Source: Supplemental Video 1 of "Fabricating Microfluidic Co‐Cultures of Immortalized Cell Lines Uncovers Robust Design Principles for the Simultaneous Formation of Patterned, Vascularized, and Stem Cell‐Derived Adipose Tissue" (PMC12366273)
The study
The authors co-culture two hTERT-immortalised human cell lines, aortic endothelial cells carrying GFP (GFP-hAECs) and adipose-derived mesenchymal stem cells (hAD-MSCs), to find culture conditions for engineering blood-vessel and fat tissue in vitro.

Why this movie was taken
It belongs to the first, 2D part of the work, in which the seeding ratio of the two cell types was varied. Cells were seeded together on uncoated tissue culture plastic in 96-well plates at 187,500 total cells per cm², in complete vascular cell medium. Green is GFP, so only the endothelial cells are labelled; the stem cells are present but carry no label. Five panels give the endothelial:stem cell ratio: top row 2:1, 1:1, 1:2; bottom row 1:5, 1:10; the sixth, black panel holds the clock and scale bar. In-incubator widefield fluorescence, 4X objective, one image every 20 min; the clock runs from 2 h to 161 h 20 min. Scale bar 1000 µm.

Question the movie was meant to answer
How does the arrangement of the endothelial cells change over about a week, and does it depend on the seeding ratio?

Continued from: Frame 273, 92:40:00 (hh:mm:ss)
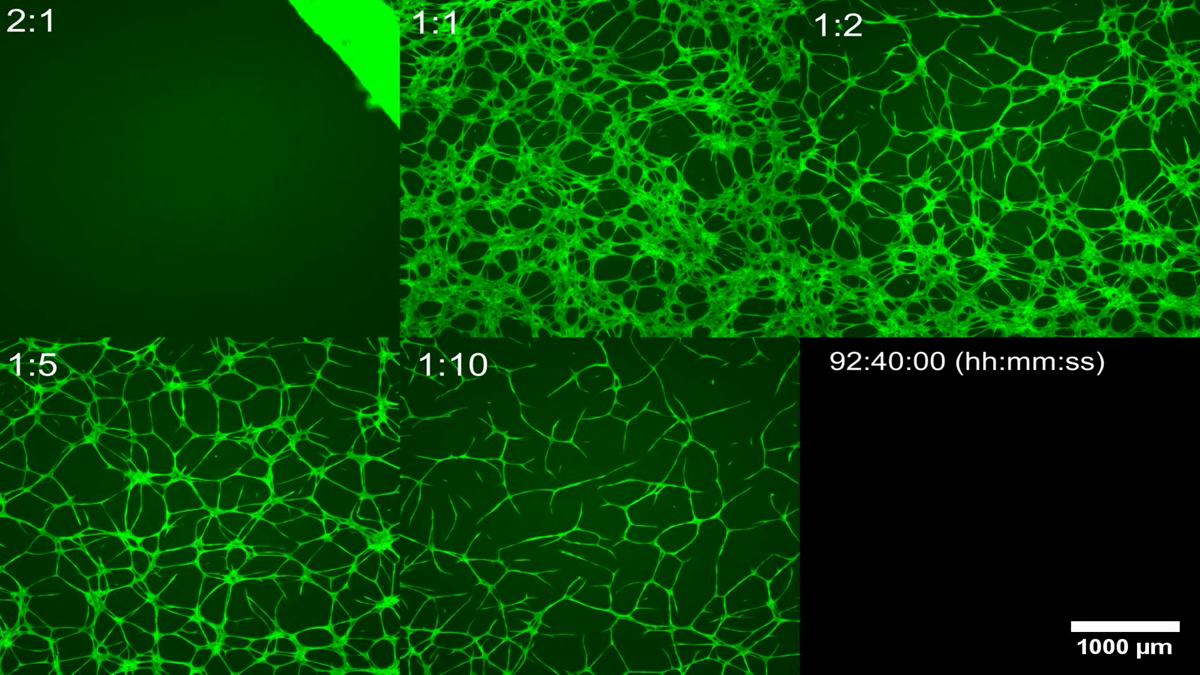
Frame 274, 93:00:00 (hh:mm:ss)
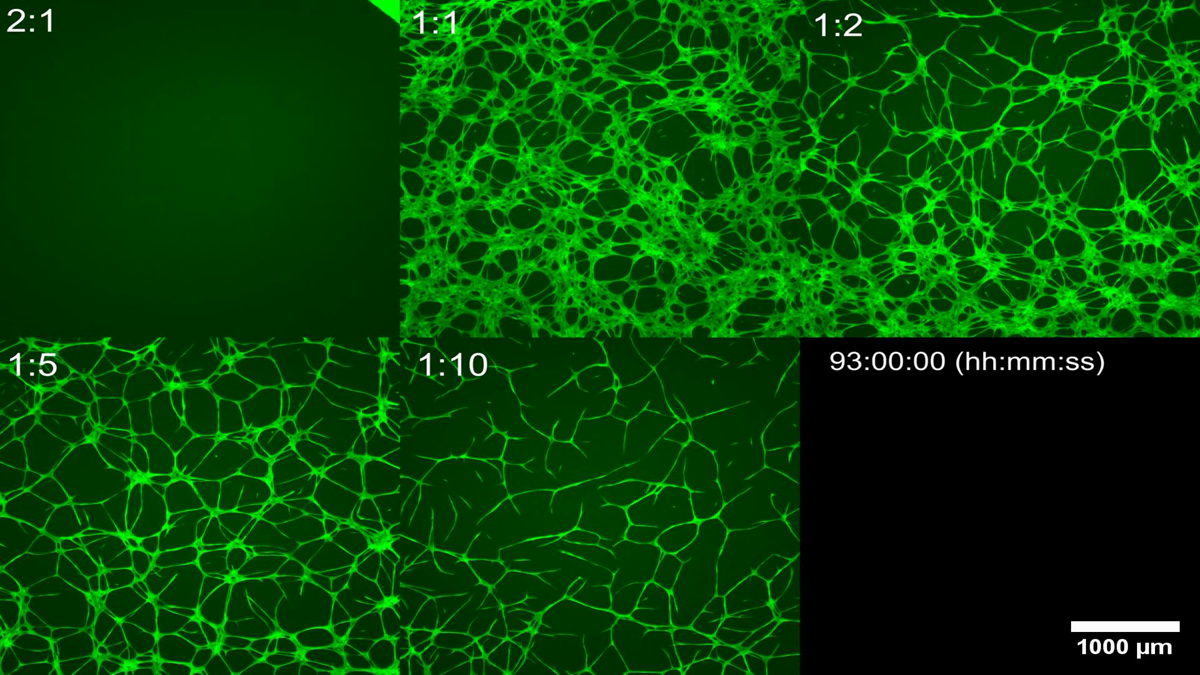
The detached 2:1 layer is still withdrawing, and only a small wedge of its GFP mass remains in view. Its edge has moved roughly 600 µm in 20 minutes, far beyond endothelial crawling speed, so the mass is moving as one body. The sheet is probably still shortening under actomyosin tension now that the plastic no longer resists it, perhaps toward a point where it remains attached. A loose mass drifting or rolling in the medium would look the same, because most of it lies out of view. The release therefore continued beyond the single interval I described.

The cleared plastic shows no obvious endothelial cells left behind or resettled, which supports detachment as a coherent sheet. Unlabelled stem cells could remain there unseen.

The other four networks keep the same nodes, loops and free ends. Even the crowded 1:1 cords show no recoil, so their anchorage still holds, although the 2:1 layer also looked intact shortly before it failed.

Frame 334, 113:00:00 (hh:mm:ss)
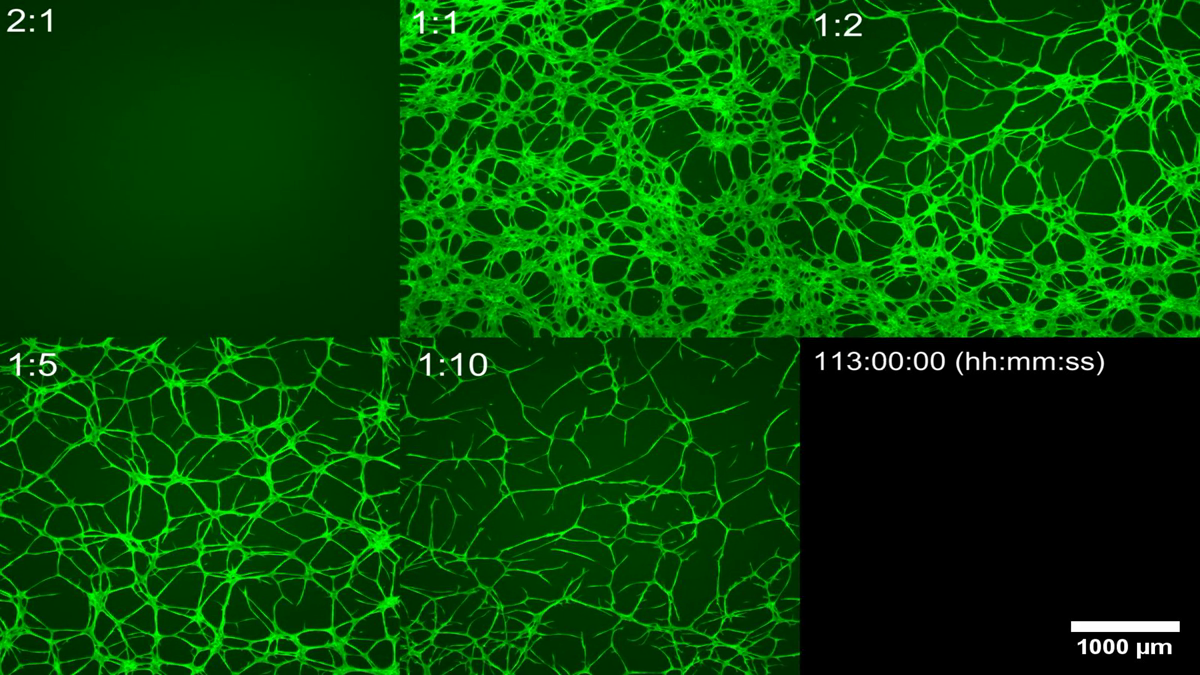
The surviving endothelial networks keep their main layout but fill in, while the cleared 2:1 plastic stays bare. The last sliver of the detached mass leaves view within about four hours, and no GFP network recolonises the field, so the layer left few or no viable endothelial cells in view. Unlabelled stem cells could remain.

The slow loss of strands before 92 h has reversed. Total cord length rises by about 12 to 16% at 1:1, 1:2 and 1:5, mostly in the first 10 to 20 hours after the disturbance at 92:20. New thin cords run beside or between persistent nodes and subdivide many polygons. The same rise followed the disturbance at 47:40, so refreshed medium, with growth factors and serum, is a likely cause; stronger GFP in thin strands could exaggerate it.

At 1:1, cords sharpen without recoil, but one corner becomes steadily denser in GFP with strands aligned toward it, suggesting local compaction. The layer stays attached, so the 2:1 failure may reflect even higher endothelial density, fewer stem cells or chance.

At 1:10, segments join into longer chains and fine branches multiply in the denser lower region; cord length gains about a fifth and most cords now belong to one connected network, although many ends remain free. Sprouting, migration or proliferation could explain this.

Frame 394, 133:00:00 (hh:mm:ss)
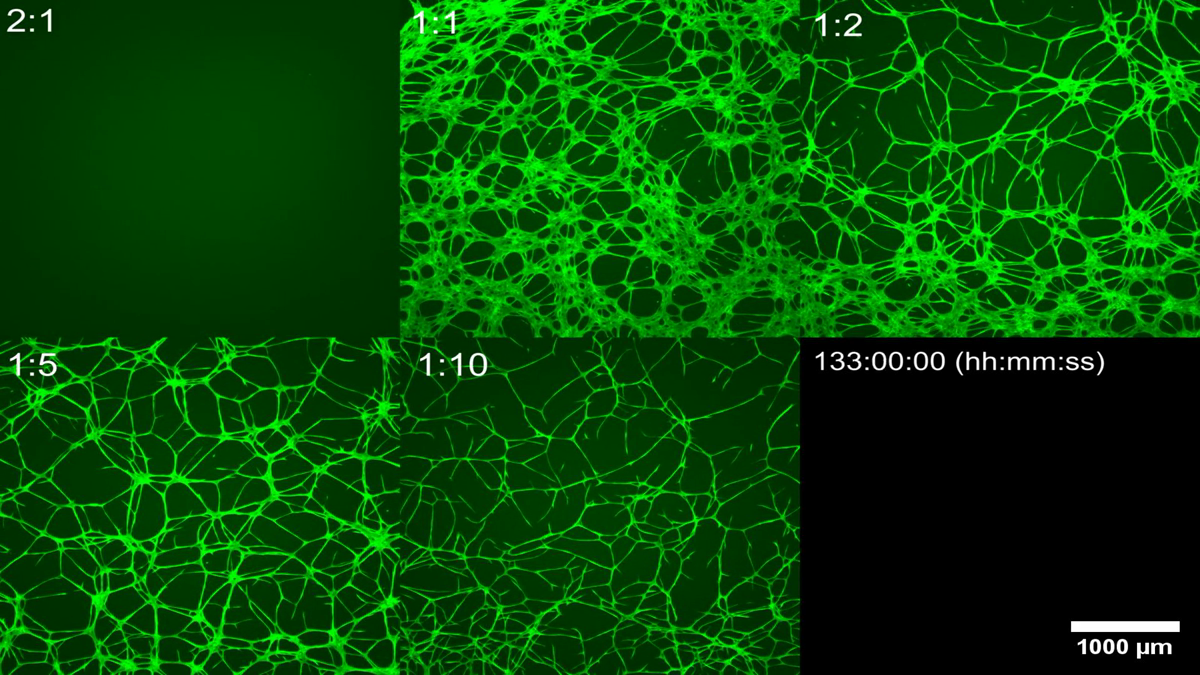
The surviving endothelial networks are mainly maintaining themselves, but the edge of the 1:1 cell layer has pulled into view. From about 116 h its corner becomes denser and brighter in GFP, and a strip of bare plastic opens outside it, reaching some 300 µm along the field border by 133 h. A few thin strands still bridge the strip. The margin is therefore retracting and packing its endothelial cells, as at 2:1. There it jumped within 20 minutes; here it creeps at roughly 15 to 20 µm per hour with no visible recoil, so attachments are probably yielding one after another. Stem cells may pull too, but are unlabelled.

At 1:1, total cord length falls by nearly a tenth as thin connections fade, and at 1:2 it slips slightly; at 1:5 it is nearly level. Most nodes and large loops persist, and short endothelial pieces lie inside the meshes, either remnants of retracted bridges or new sprouts. The recent filling-in has thus given way to slow loss, perhaps as the medium ages.

At 1:10, fine branches and links increase until about 130 h, forming a connected but slender, open-ended mesh. Migration, elongation and division could all contribute. Scarcity thus delays connection more than it prevents it. The 2:1 plastic remains free of visible endothelial cells.

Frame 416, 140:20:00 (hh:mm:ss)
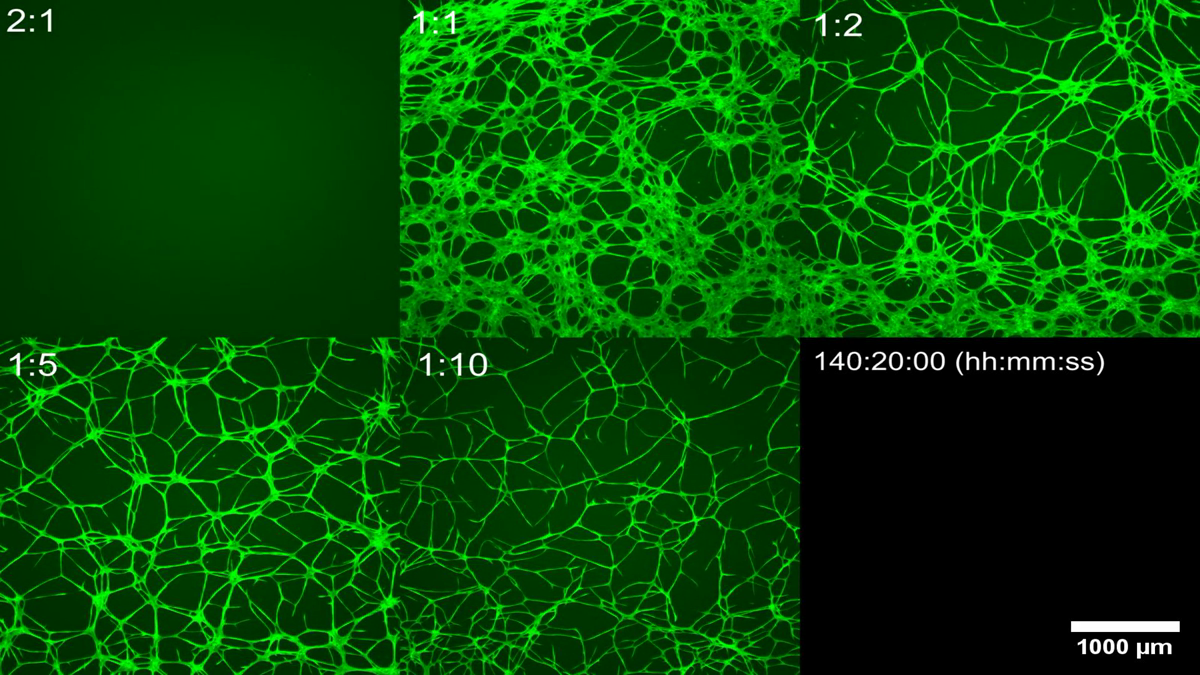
The endothelial networks are holding their layout, and the main change is further retraction of the layer edge at 1:1. Its dense, GFP-rich margin stays compact while it draws inward, and the bare plastic outside it grows by about a third in seven hours, now reaching some 350 µm along the field border. Thin strands still bridge the bare strip, and the loops further in keep their places.

The slow pace and lack of recoil suggest that most cells stay attached while the margin's adhesions yield little by little to tension in the sheet. Loss of cells at the edge could also expose plastic, but the neighbouring mass does not thin as that would predict.

At 1:2 and 1:5, the same nodes and polygons persist, consistent with lasting junctions and anchorage. At 1:10, fine segments shift locally with no net gain in cord length, so its linking has paused. No endothelial cells return to the 2:1 field.

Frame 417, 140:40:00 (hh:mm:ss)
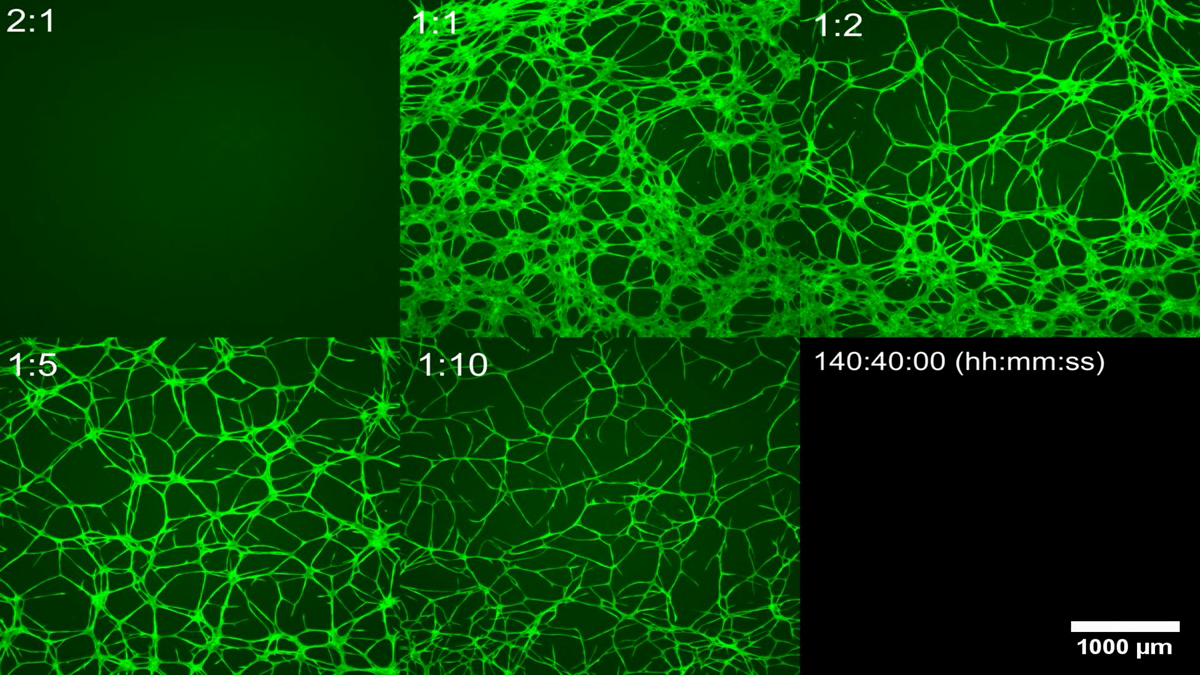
The endothelial networks did not visibly reorganise in these 20 minutes, although the plate was probably disturbed again. The fields at 1:2 and 1:5 jump by several micrometres as rigid images, and brightness steps in most wells, as at 47:40 and 92:20. These events lie about 45 to 48 hours apart, which fits routine medium changes.

At 1:1, 1:2 and 1:5, the same nodes, loops and short spurs persist. At 1:10, the same segments keep their free ends, with no clear new link. Cell crawling over this interval would be too small to resolve, so the cells may still be shifting along their cords. The 1:1 layer, despite its free and slowly retreating edge, shows no recoil, so its anchorage has survived the immediate disturbance. That is only weak reassurance, since the 2:1 layer was also still attached in the first frame after the disturbance at 92:20.

The 2:1 field still contains no recognisable endothelial cells. Its diffuse haze, which had built up slowly since the layer left, drops by about a seventh at once. It has no cell-like structure, so the drop probably reflects replaced medium and removed fluorescent material rather than death of attached cells. Unlabelled stem cells could still be there.

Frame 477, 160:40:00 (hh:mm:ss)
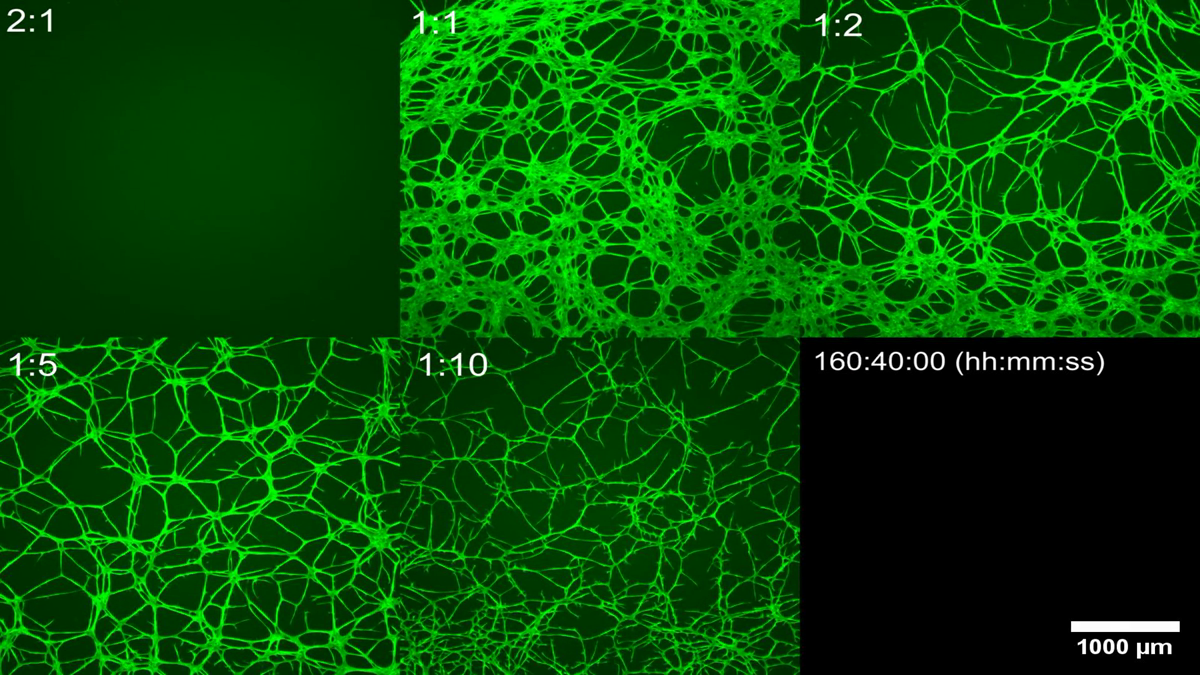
All surviving endothelial networks are gaining thin strands again, most strongly at 1:10. Since 140 h, total cord length rises by about 13% at 1:1, 7% at 1:2, 11% at 1:5 and a fifth at 1:10. This is the third rise to follow a probable medium change, which strengthens the case that endothelial cells extend or multiply when growth factors and serum are renewed and lose strands as they run down. No well was left unfed, so this remains an inference.

At 1:10, the cords stay smooth until about 152 h, then become jagged with short side spurs over some eight hours, and the lower region fills with a finer tangle. Many spurs end freely. Sprouting is a likely cause: each endothelial cell here has the most stem cells around it, and such cells secrete VEGF and HGF in other work (PMC8509224). Division, or cords splitting under stromal pull, could also roughen them. A few similar spurs appear at 1:5, so the response is not exclusive to 1:10.

At 1:2 and 1:5, the main nodes and polygons persist, which fits durable junctions and anchorage. At 1:1, the dense margin stays compact and its free edge creeps further inward without recoil, so crowding has not caused wholesale detachment there. No endothelial cells return to the 2:1 field.

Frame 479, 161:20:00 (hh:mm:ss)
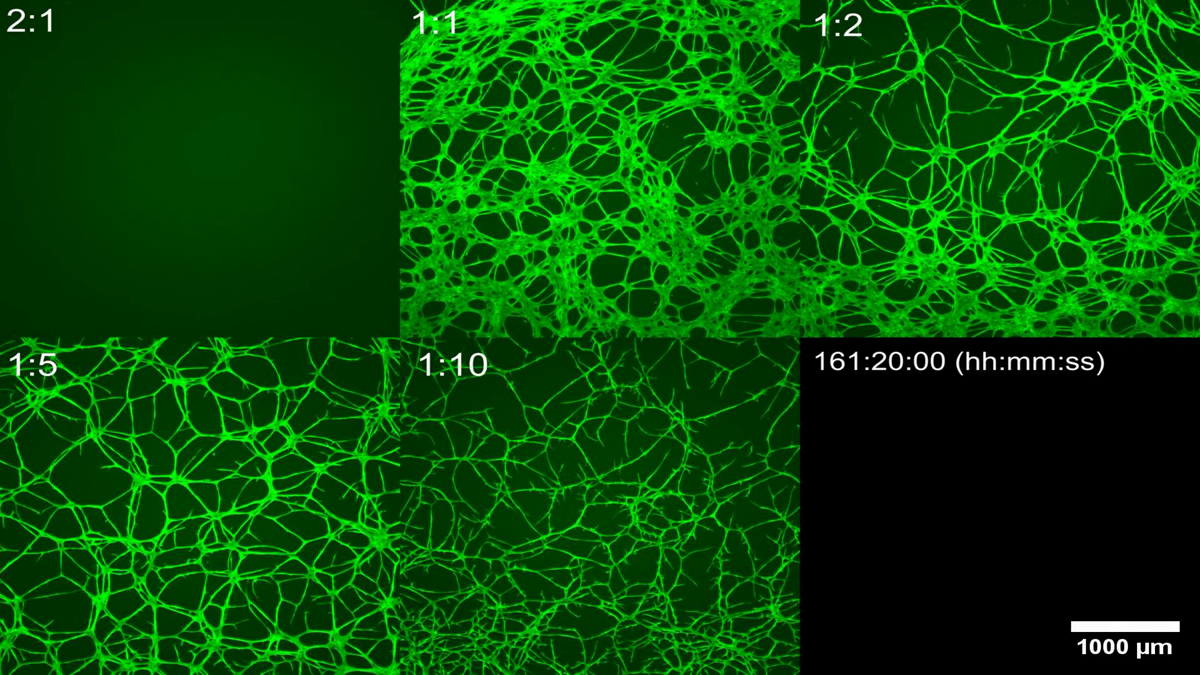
The endothelial networks did not visibly reorganise over these last 40 minutes. At 1:1, 1:2 and 1:5, the cells keep the same nodes, loops and short remnants inside the meshes, and the retracted edge at 1:1 shows no recoil, so junctions and the remaining anchorage still hold against the pull along the cords. At 1:10, the same jagged cords and free-ended spurs persist; they took hours to appear, so a still interval does not show branching has stopped. The 2:1 field remains without visible endothelial cells.

The movie therefore ends with arrangement still dependent on ratio: dense perforated mesh at 1:1, open polygons at 1:2 and 1:5, and a fine, largely connected network with many free ends at 1:10. Endothelial supply probably sets how readily cells connect, tension and adhesion how long the layer stays down, and renewed medium when strands are added. The two wells richest in endothelial cells are also the two whose layer edge pulled into view, but with one field per ratio this could be chance. The unlabelled stem cells leave their part unseen, and whether any cord has a lumen remains unknown.

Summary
GFP endothelial cells, sharing uncoated plastic with unlabelled stem cells, first build networks mainly by rearranging. At 2 h they are scattered short spindles, dense at 2:1 and sparse at 1:10. They lengthen through about 9 h, join into chains by 12 h and form branching cords with endothelial-free gaps by 22 h. Until about 47 h strands merge or vanish and holes enlarge, probably because actomyosin tension passes through junctions between cells. At 47:40, 92:20 and 140:40 the fields jump and brightness steps, probably medium changes. After each, total cord length at 1:1, 1:2 and 1:5 rises by roughly 7 to 19% over 10 to 30 h, and after the first two it then levels or falls, while the main nodes can persist for days. The layer fails at its margin where endothelial cells are most crowded. At 2:1 an edge springs inward between 65:20 and 65:40, creeps on, and the whole visible layer collapses by 92:40, just after the second disturbance; no endothelial network returns. At 1:1 a layer edge enters view from about 116 h and retracts slowly without collapse. At 1:10, cords connect gradually from about 70 h and gain fine spurs after 152 h. Stem cells presumably contribute force, matrix and growth factors, but remain unseen.

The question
Endothelial cells change from scattered spindles (2 h) to branching cords (22 h) and then to networks that can last to 161 h while their thin strands come and go. The arrangement differs with ratio: dense perforated mesh at 1:1, open polygons at 1:2 and 1:5, and a late, slender but largely connected network with many free ends at 1:10. The 2:1 network forms but is lost at 92:40. Frames at 47:40, 92:40, 133:00 and 161:20 show this best. The movie answers the change over time clearly and the ratio dependence partly: one field per ratio gives no replication, local density varies within wells, and changing the ratio alters endothelial and stem cell numbers together. The probable medium changes add a time course of their own. Lumens and stem cell arrangement are unresolved.

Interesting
1. The 2:1 layer was lost in two steps: a marginal release at 65:40 with no jolt in other wells, then collapse of the whole view within 20 minutes of the disturbance seen at 92:20. Coherent release is nearly certain and its timing after handling is clear; that tension built at a weakened edge is likely but untested. Replicate wells left unhandled, fibronectin coating and low-dose blebbistatin would test tension against adhesion and disturbance.

2. Cord length follows a repeated cycle: gain after each probable medium change, then a plateau or loss. The timing is clear at 1:1 and 1:2 and weaker at 1:5 and 1:10; the cause is inferred, and brighter GFP in thin strands may exaggerate it. Feeding wells at staggered times, or with and without VEGF, would settle it.

3. At 1:10, smooth cords gained short, free-ended spurs after about 152 h, with only a few at 1:5. The change is clear; sprouting driven by abundant stem cells is a guess, and division, splitting or shedding could look similar. Higher magnification, EdU labelling and VEGF-receptor inhibition would help separate these.

